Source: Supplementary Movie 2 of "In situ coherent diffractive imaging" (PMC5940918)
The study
The authors develop a lensless imaging method that computes images from a time series of laser or X-ray diffraction patterns, using a region that does not change over time as a constraint. They test it with simulations and with optical laser experiments on a metal sample and on living cells.

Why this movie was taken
It is the test on a biological sample. Live human glioblastoma cells (U-87 MG line), unlabelled and untreated, are sealed in culture medium between two coverslips and lit with a 543 nm laser through a 100 µm pinhole, which gives the round field. Colour shows the reconstructed phase shift of the light passing through the sample, not a fluorescent marker; no colour scale is given. Single panel. At the start the paper describes a large cell, about 100 µm long, and a smaller cell to its right, about 25 µm long. There are 48 frames with a printed clock from 0 to 423 min, so about 9 min apart. No scale bar is visible in the frames supplied.

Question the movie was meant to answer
Can the method follow living cells over hours, and how do the shape, position and contact of these two cells change, if at all?

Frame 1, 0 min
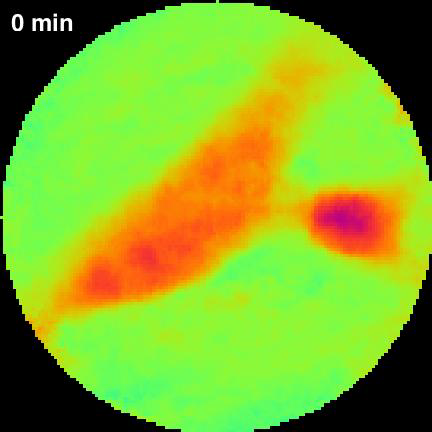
Two living glioblastoma cells share this field, and the contrast comes from their own dry mass: protein-rich cytoplasm and organelles delay light more than medium does, so phase shift tracks thickness multiplied by excess refractive index. U-87 MG cells are adherent and migratory. In such cells generally, actin polymerisation pushes out thin protrusions, integrin adhesions grip the glass, and actomyosin contraction pulls the body and rear along, typically over tens of minutes to hours. Frames every 9 min should therefore catch changes in shape, position and contact, though not fast membrane ruffling.

At the start, the large cell is spread and polarised, its body tapering into thin extensions at both ends. Its phase shift is moderate and uneven, strongest in two patches toward one end; these could be thicker cytoplasm, clustered organelles or part of the nucleus, which cannot be identified without a label. The smaller cell is compact and differs most from the medium, so it is probably taller and less spread. It is not simply a loose round cell, though: from its outer side two faint processes run to the field edge, probably attached to the glass or to something outside the field. Rounding for division therefore has little support. A faint bridge joins its pointed side to the large cell's flank, suggesting a thin process or touching edges, although blur between close neighbours could contribute. One frame cannot show whether either cell is moving.

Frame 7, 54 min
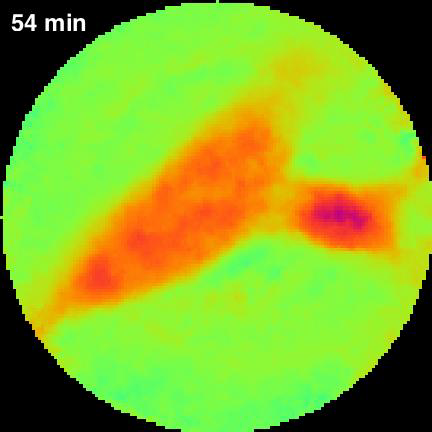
The smaller cell is spreading toward its neighbour and broadening the contact region. Over 54 min its near edge advances by roughly 3 µm while its far side moves little, and the link to the large cell's flank becomes wider and denser. The change builds gradually, as expected if actin-driven protrusion and new adhesions extend that edge, though tension through an existing link could also draw it over. Real membrane contact still cannot be separated from overlap or blur.

The smaller cell also becomes more angular, with drawn-out corners, and its densest region narrows slightly, so its mass is probably spreading into a flatter shape. This weakens the idea of rounding for division.

The large cell keeps its axis and overall position, but its extension beyond the smaller cell thins, mostly within the first 18 min and with some fluctuation afterward. Cytoplasm has probably withdrawn toward the body while a faint tip remains, perhaps still attached. One of its two dense patches also fades, suggesting internal redistribution.

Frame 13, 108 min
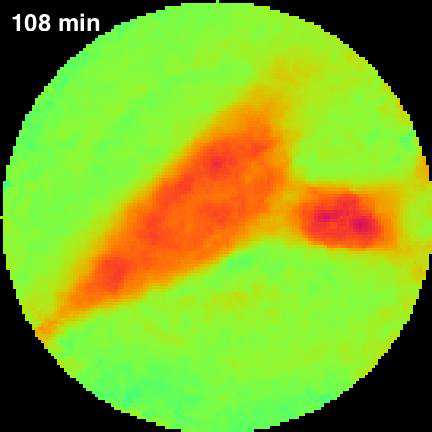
The smaller cell is redistributing its dry mass within an almost stationary outline. Its central ridge of high phase shift weakens and, from about 81 min, resolves into two foci with a less dense zone between them, clearest at 108 min. Continued flattening, or movement of dense organelles or nuclear material, could do this. Division is not supported, because the cell stays angular, without rounding or a furrow. Its near edge has largely stopped advancing and the bridge persists, so the earlier spreading has slowed while contact, or close apposition, holds.

The large cell is drawing cytoplasm inward from the end away from its neighbour. Over the 54 min that end narrows to a thin tail, and its dense patch shifts gradually about 3 µm toward the body. Actomyosin contraction with a still-attached tip is a likely cause, though organelle transport could move the patch alone. A second dense spot strengthens mid-body from about 90 min, but the opposite end barely advances, so this is reshaping rather than clear migration.

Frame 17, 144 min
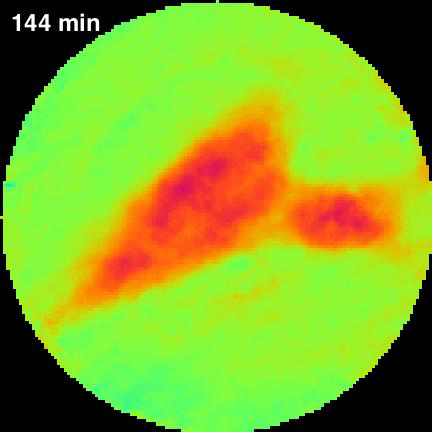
The large cell is now contracting from both ends and gathering its dry mass into a shorter, thicker body. Its footprint shrinks by about a tenth in 36 min. The extension beyond its neighbour fades until the tip that had persisted is barely detectable, so that tip has probably thinned or let go of the glass. At the opposite end the tail pales, and its dense patch moves another 2 to 3 µm inward. Meanwhile the mid-body gains phase shift, mostly after 126 min, with two strong foci along the flank facing away from the smaller cell. Actomyosin contraction with weakening end adhesions would explain this, since withdrawn cytoplasm thickens the centre; organelle clustering could add to the foci. A uniform phase offset is unlikely, because the medium stays steady and the signal summed over both cells hardly changes. Retraction at both ends argues against directional migration.

The smaller cell stays in place. Its two foci fluctuate and are less distinct at 144 min, so they were not a stable separation, which further weakens any reading of division. The bridge not only persists but grows slowly denser and wider, and the smaller cell's near edge creeps another 1 to 2 µm along it, so contact or close apposition is still strengthening.

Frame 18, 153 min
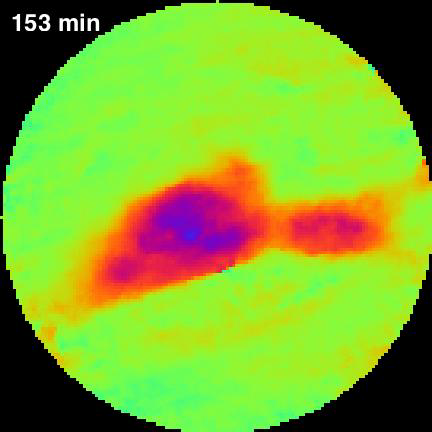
The large cell abruptly lets go at the end beyond its neighbour and collapses toward its middle. That end retreats by roughly 15 µm within 9 min, compared with a few micrometres over the earlier half-hours, and leaves a short, blunt projection. The opposite end and its dense patch barely move. Adhesions there probably failed under actomyosin tension, so the freed end recoiled toward the side still anchored. Phase shift through the body rises sharply as the same cytoplasm packs into a smaller, probably taller shape, although a jagged break along the lower flank looks like a phase-reconstruction error. Early mitotic rounding or a stress response could also drive such contraction, and this frame cannot separate them.

The smaller cell narrows, shifts slightly and stays joined to the large cell by a denser bridge, even though the large cell's flank has pulled away. This favours a real, load-bearing contact over blur, with tension probably passing through it.

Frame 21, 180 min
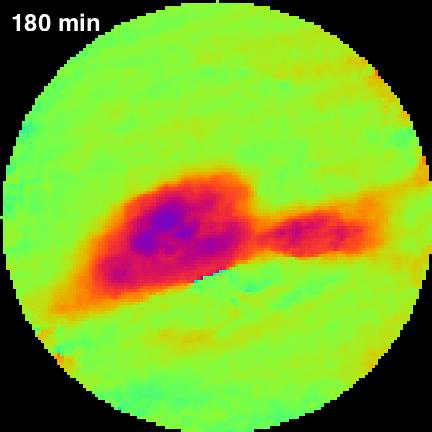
The large cell has stopped collapsing and is re-spreading toward its anchored end, away from the neighbour. The blunt projection left at the released end is absorbed over about 18 min, leaving a broad shoulder. Meanwhile the opposite tail regains phase shift over several micrometres, so cytoplasm is probably flowing back into it as actin protrusion resumes. The central peak stays high at 162 min, then falls and breaks into separate foci displaced toward that tail, as expected if the body flattens and organelles redistribute. The cell never becomes round, which weakens mitotic rounding. My earlier case against directional migration also needs softening: rear release followed by regrowth at the other end resembles a migration step, though net advance is still small.

The smaller cell follows. Its near end tapers to a point and its dense region shifts roughly 4 µm toward the large cell, while its far end moves little. The narrow junction moves with them, consistent with traction through a real contact, although active protrusion could contribute.

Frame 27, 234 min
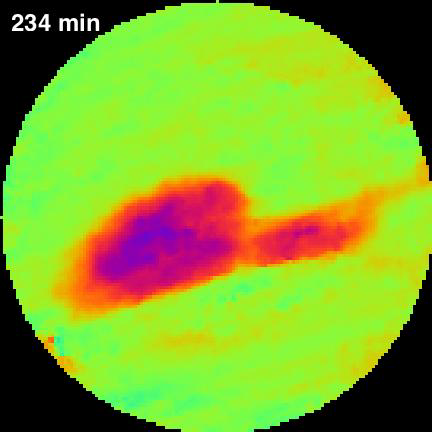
The large cell is translocating its body toward the anchored end, so the release now looks more like part of a migration step. Over 54 min its densest material shifts gradually by about 4 to 6 µm in that direction, the thicker cytoplasm behind its front advances by about 3 to 5 µm, and the shoulder at the released end follows by roughly 2 µm. The thin margin ahead behaves differently: it reaches out a further 3 to 4 µm until about 216 min, then loses most of that gain by 234 min, leaving a broad, blunt front. Actin protrusion probably extended this thin edge and part of it failed to stay attached, while actomyosin and forward flow of cytoplasm filled in behind; organelle transport could account for part of the internal shift. Phase shift stays high, so the cell has not flattened back to its starting form.

The smaller cell moves about 2 to 3 µm in the same direction, and its pointed near end broadens into a wider junction. Its far end narrows into a more distinct trailing process, as expected if that end remains attached while the body is pulled or crawls forward. A lower-phase zone marks the junction at 234 min, probably where two thin margins meet, but it does not show separation.

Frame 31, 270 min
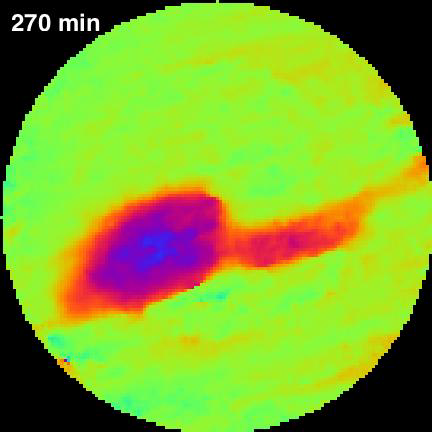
The large cell is still translocating toward its anchored end, but its rear now moves faster than its front, so it shortens as it goes. The shoulder facing the neighbour retreats about 5 µm over 36 min, while the front advances about 2 to 3 µm and the centre of the dense material moves about 2 µm the same way. Phase shift rises across the body and peaks mid-cell, where several foci gather, as expected if actomyosin pulls the rear in and packs cytoplasm into a shorter, taller shape; organelle clustering may add to it. Front advance with faster rear retraction fits migration better than contraction alone. Early mitotic rounding or stress would not readily explain an advancing front, though neither is excluded. The sharp steps along the lower flank are probably phase-reconstruction errors, not membrane tearing.

The smaller cell follows the retreating flank: its near end moves about 4 to 5 µm and its far shoulder about 2 to 3 µm, while its trailing process stays extended. The low-phase zone at the junction partly fills in, so contact persists. This coupled motion supports traction, though active crawling could contribute.

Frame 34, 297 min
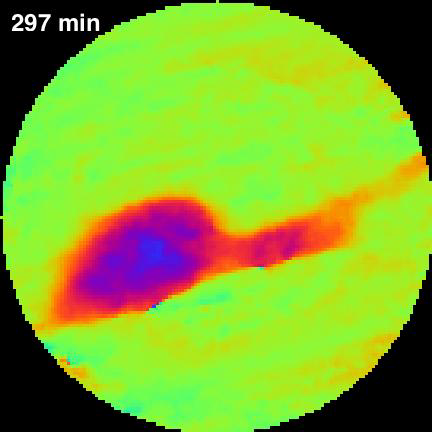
The large cell keeps pushing its anchored end forward while its rear follows, so it is steadily moving away from its former rear attachment. Over 27 min the blunt front sharpens and advances by roughly 2 to 3 µm, with a faint process reaching toward the field edge, clearest from 279 min. The rear shoulder withdraws by a similar distance, fastest after 288 min, and slopes into the junction. Actin protrusion at the front with actomyosin retraction behind would produce this. Dense material extends toward the front by a similar 2 to 3 µm, so front, body and rear now move together; the central foci only fluctuate and show no clear organelle transport. This tapering further weakens mitotic rounding and supports slow directional migration, at a few micrometres per half-hour.

The smaller cell's far shoulder follows by about 3 µm, while its densest material stays nearly in place. The junction lengthens into a smoother, slimmer neck, roughly 2 µm narrower than before and hardly denser. That is expected if cytoplasm is being stretched between two mechanically coupled cells, although overlapping margins could look similar. Its trailing process remains extended, probably still attached.

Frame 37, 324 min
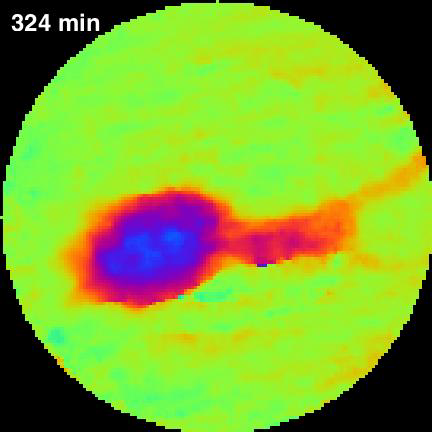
The large cell is now losing its front and contracting into a shorter, more oval body. The front holds until 306 min, then recedes about 6 to 9 µm in 18 min, fastest at its thin edge, and the faint process toward the field edge goes with it. Small pointed projections remain along the margin, probably retraction fibres or remnants of the extended edge still attached to the glass. Phase shift rises across the interior, with several strong foci, as expected if weakening front adhesions let actomyosin pack the cytoplasm into a taller body.

The rear shoulder shifts about 3 to 4 µm toward the neighbour, and the dense interior also turns back by about 3 µm, so the slow migration toward this end has reversed. Mitotic rounding becomes more plausible again, although the body is not spherical. Stress-driven contraction fits equally well, and in other cells partial loss of adhesion is itself enough to trigger actomyosin-dependent rounding in interphase (PMC10165398).

The smaller cell remains joined at a shorter, broader neck. Its outer shoulder and trailing process hardly move, while phase shift rises slightly toward the junction, suggesting internal redistribution rather than recoil.

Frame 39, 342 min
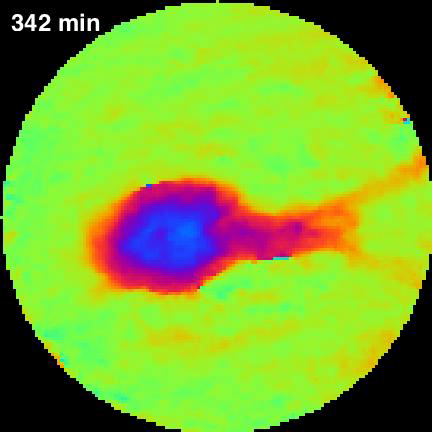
The large cell is now moving as a whole toward its neighbour, because its former front keeps letting go. That margin retreats steadily by about 5 µm in 18 min and loses most of its pointed projections, so the last adhesions there are probably failing. The side facing the neighbour advances about 3 µm, and the separate foci merge into a more compact dense mass. Released from the glass, the body could be pulled by cortical contraction and tension through the junction. It stays oval, so mitotic rounding remains possible but unproven.

The smaller cell changes mostly after 333 min. Its outer end thins and becomes concave between two trailing processes, the second previously faint, while phase shift rises in the neck. Cytoplasm is probably being drawn toward the junction while two anchored points hold the outer end, as expected in a cell under tension. The smaller cell may therefore now be the anchor, reversing the earlier pattern in which it followed, although overlap between the cells could also make the neck denser.

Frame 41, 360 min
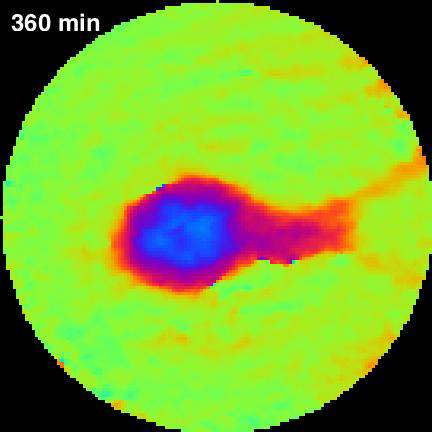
The large cell is still moving toward its neighbour while rounding further. Its former front retreats about 5 µm in 18 min; a small pointed remnant persists at 351 min and is absorbed by 360 min, probably as the last weak adhesions fail. The dense centre and the shoulder facing the smaller cell both shift about 3 to 4 µm the same way, so the body is translocating as well as shrinking at one edge. Interior phase shift stays high, with foci that only fluctuate. Cortical contraction plus pull through the junction would explain this. The rounder outline keeps mitotic rounding plausible, but the broad neck and absence of a furrow leave it unproven.

The smaller cell's outer end stays nearly in place, supporting its role as anchor. Its lower trailing process fades near the body after 351 min, and the concave end fills out, as expected if that attachment thins or releases and the stretched edge relaxes. The neck broadens, probably as cytoplasm is pushed in or the cells overlap, while the upper process persists.

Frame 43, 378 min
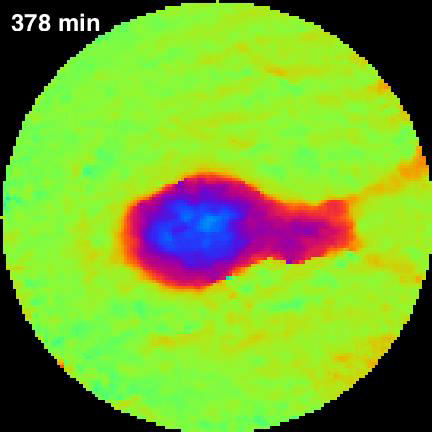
The large cell is still moving as a body toward its neighbour, now with little further rounding. Its former front retreats about 2 µm, while the dense interior and the shoulder facing the smaller cell each advance about 3 µm, mostly after 369 min. Its width barely changes, so this is translocation more than contraction, and the teardrop outline tapering into the neck gives mitotic rounding no new support. Tension through the junction could be pulling a weakly attached body, though actin-driven spreading of the leading shoulder would look similar. The interior foci rearrange without a consistent direction.

The smaller cell keeps its outer end nearly fixed, so the neck shortens, and phase shift rises along the cell out to that end. Its cytoplasm is probably thickening as the large cell closes in, although overlap could add to the signal near the junction. The lower process looks joined to its corner again at 369 min and fainter at 378 min, so I was too quick to suggest it had released; it may remain attached as a thin strand.

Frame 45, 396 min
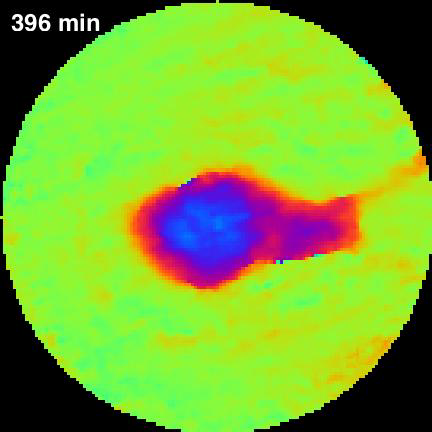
The large cell keeps moving toward the smaller cell's outer end, which still behaves mainly as an anchor. Over 18 min the large cell's dense interior advances about 2 to 3 µm, its neighbour-facing shoulder slightly less surely, and its former front follows by 2 to 3 µm. That trailing margin also narrows, making the body more angular, which further weakens mitotic rounding. Traction through the junction remains likely, though active crawling by the large cell would also fit.

The smaller cell's outer margin stays concave and shifts outward by about 1 µm at most, near the resolution of the image. Thickening of the cell would make its edge appear to advance by that much, so a joint movement of the pair is not established. Its upper corner sharpens toward a thinner, straighter process, probably under tension. Its own dense zone becomes more distinct as phase shift rises there, leaving a less dense saddle next to the large cell. Cytoplasm is probably being compressed between the approaching body and the fixed outer end. Two separate masses therefore persist, but phase shift cannot show whether their membranes remain separate at the saddle.

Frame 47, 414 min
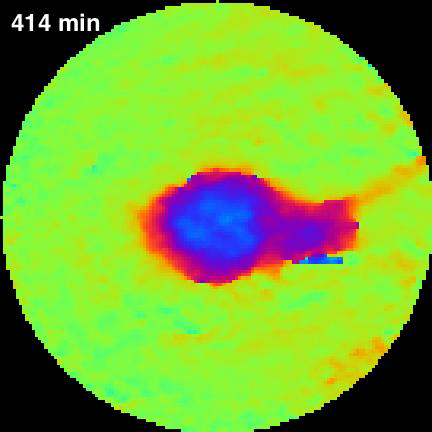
The large cell is still being drawn toward its neighbour while the smaller cell's outer end stays put, so the pair is compacting. Over 18 min the large cell's trailing margin moves in steadily by about 2 µm, leaving a faint point that is probably a retraction fibre, and its dense interior shifts about 2 to 3 µm the same way. The smaller cell's outer margin does not advance, as expected if it remains anchored.

Between them, the less dense saddle gains phase shift, but the smaller cell's dense zone gains nearly as much, so a shallow dip still separates the two masses. Cytoplasm squeezed into the junction or greater overlap of the margins would do this. Membrane fusion would also allow cytoplasm to fill the saddle, but it cannot be inferred from phase alone. The large cell's outline becomes slightly rounder, which fits continued cortical contraction and does not establish mitosis. The smaller cell's upper process persists and looks broader at 414 min, perhaps with cytoplasm entering it, though one frame is weak evidence. The detached strip beneath this cell is probably a phase-reconstruction error, not shed cytoplasm.

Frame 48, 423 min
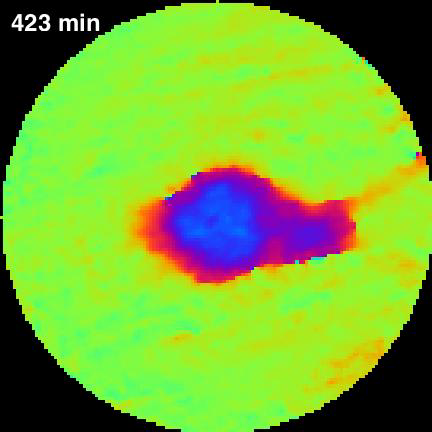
The pair has nearly paused, still joined, and the large cell's inward contraction does not clearly continue. Its dense interior shifts by less than about 1 µm, while the margin away from its neighbour becomes a blunt, low-phase edge reaching at most about 1 µm farther out. This may be a weak re-spreading of thin cytoplasm, but one frame cannot separate that from fluctuation. The outline is angular again, so the slight rounding at 414 min was not sustained.

The smaller cell's outer margin and upper process hold their places, probably still attached, and its dense zone stays distinct beyond a partial low-phase notch at the junction. Two masses are therefore still present, but this does not decide between joined cells and fused ones: newly fused cells could keep two dense bodies, and phase does not show membranes. The detached strip has almost vanished within 9 min, supporting a reconstruction error.

Over 423 min, the large cell went from long and spread to compact, and the pair became more closely apposed. Neither cell visibly divided. Adhesion loss with contraction explains this well, since partial detachment alone can drive rounding in other interphase cells (PMC10165398), but its trigger remains unknown.

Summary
Adherent glioblastoma cells hold their shape by balancing actomyosin tension against adhesion, with actin protrusion extending their edges. That machinery is known from other work; this movie shows only phase shift, which reflects thickness and refractive index. At 0 min the large cell was long and spread, with a faint bridge to the compact smaller cell, which was itself held by two thin outer processes. By 54 min the smaller cell had spread and the bridge widened, and it kept strengthening. The large cell thinned at both ends by 144 min, then pulled in one end by about 15 µm at 153 min, probably after adhesion failure. Its phase shift rose as cytoplasm packed inward. From 153 to 297 min its dense body travelled about 13 µm toward its anchored end, the front advancing and the rear following, with the smaller cell drawn along. From about 306 min that end also withdrew, and the large cell became oval and moved back about 20 µm toward its neighbour. By 423 min the pair was compact, joined and nearly still. Neither cell visibly divided.

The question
The movie answers clearly for shape and position, but only partly for contact. The method followed both cells for 423 min at 9 min intervals, despite local phase errors along steep edges. The large cell changed from elongated (0 min) to contracted (153 min) to oval (360 min) and then angular (423 min). Its dense body moved away from the smaller cell's outer end by 297 min, then back past its 153 min position by 423 min. The smaller cell was displaced, elongated and later thickened. The link grew from a faint bridge to a broad junction, and coupled movement favours real contact. The authors' caption calls this fusion. Close joining and a filling junction are compatible with that, but a shallow dip between two masses remains at 423 min, and phase cannot separate merged membranes from contact, overlap or blur. No independent microscopy checks the reconstruction here.

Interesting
First, the pair reversed direction while joined: the smaller cell's outer shoulder was drawn along by about 8 µm until 297 min, then stayed within about 1 to 2 µm while the large cell closed on it. This could be a tug-of-war decided by whichever cell grips better. I am moderately confident; cutting the junction with a laser and mapping traction forces would test it. Whether the cells also fused needs two differently labelled cells and a test for shared cytoplasm, as double-labelled hybrids have been used to show rare fusion between breast cancer and stromal cells (PMC5795285).

Second, the large cell stayed contracted for hours without dividing. Adhesion loss could be enough, since partial detachment triggers actomyosin-dependent rounding in other interphase cells (PMC10165398); stress in the sealed or illuminated chamber, or delayed mitosis, could also contribute. The trigger is very uncertain. Chromatin, viability and focal-adhesion markers, with unilluminated controls, would help. The displayed signal summed over both cells rose only about 4% at the 153 min collapse, which fits packing of the same material, but a calibrated phase scale is needed to test whether dry mass was conserved.

Third, the smaller cell kept thin outer processes toward the field edge from the first frame; the upper one lasted to 423 min and grew more distinct as the body was pulled away. It might be a retraction fibre or adhesion that let this cell act as the anchor, or a link to an unseen cell, since U87 cells form thin membrane connections in culture (PMC7509401). Confidence is low; a wider field with membrane and actin labels would show where it ends.

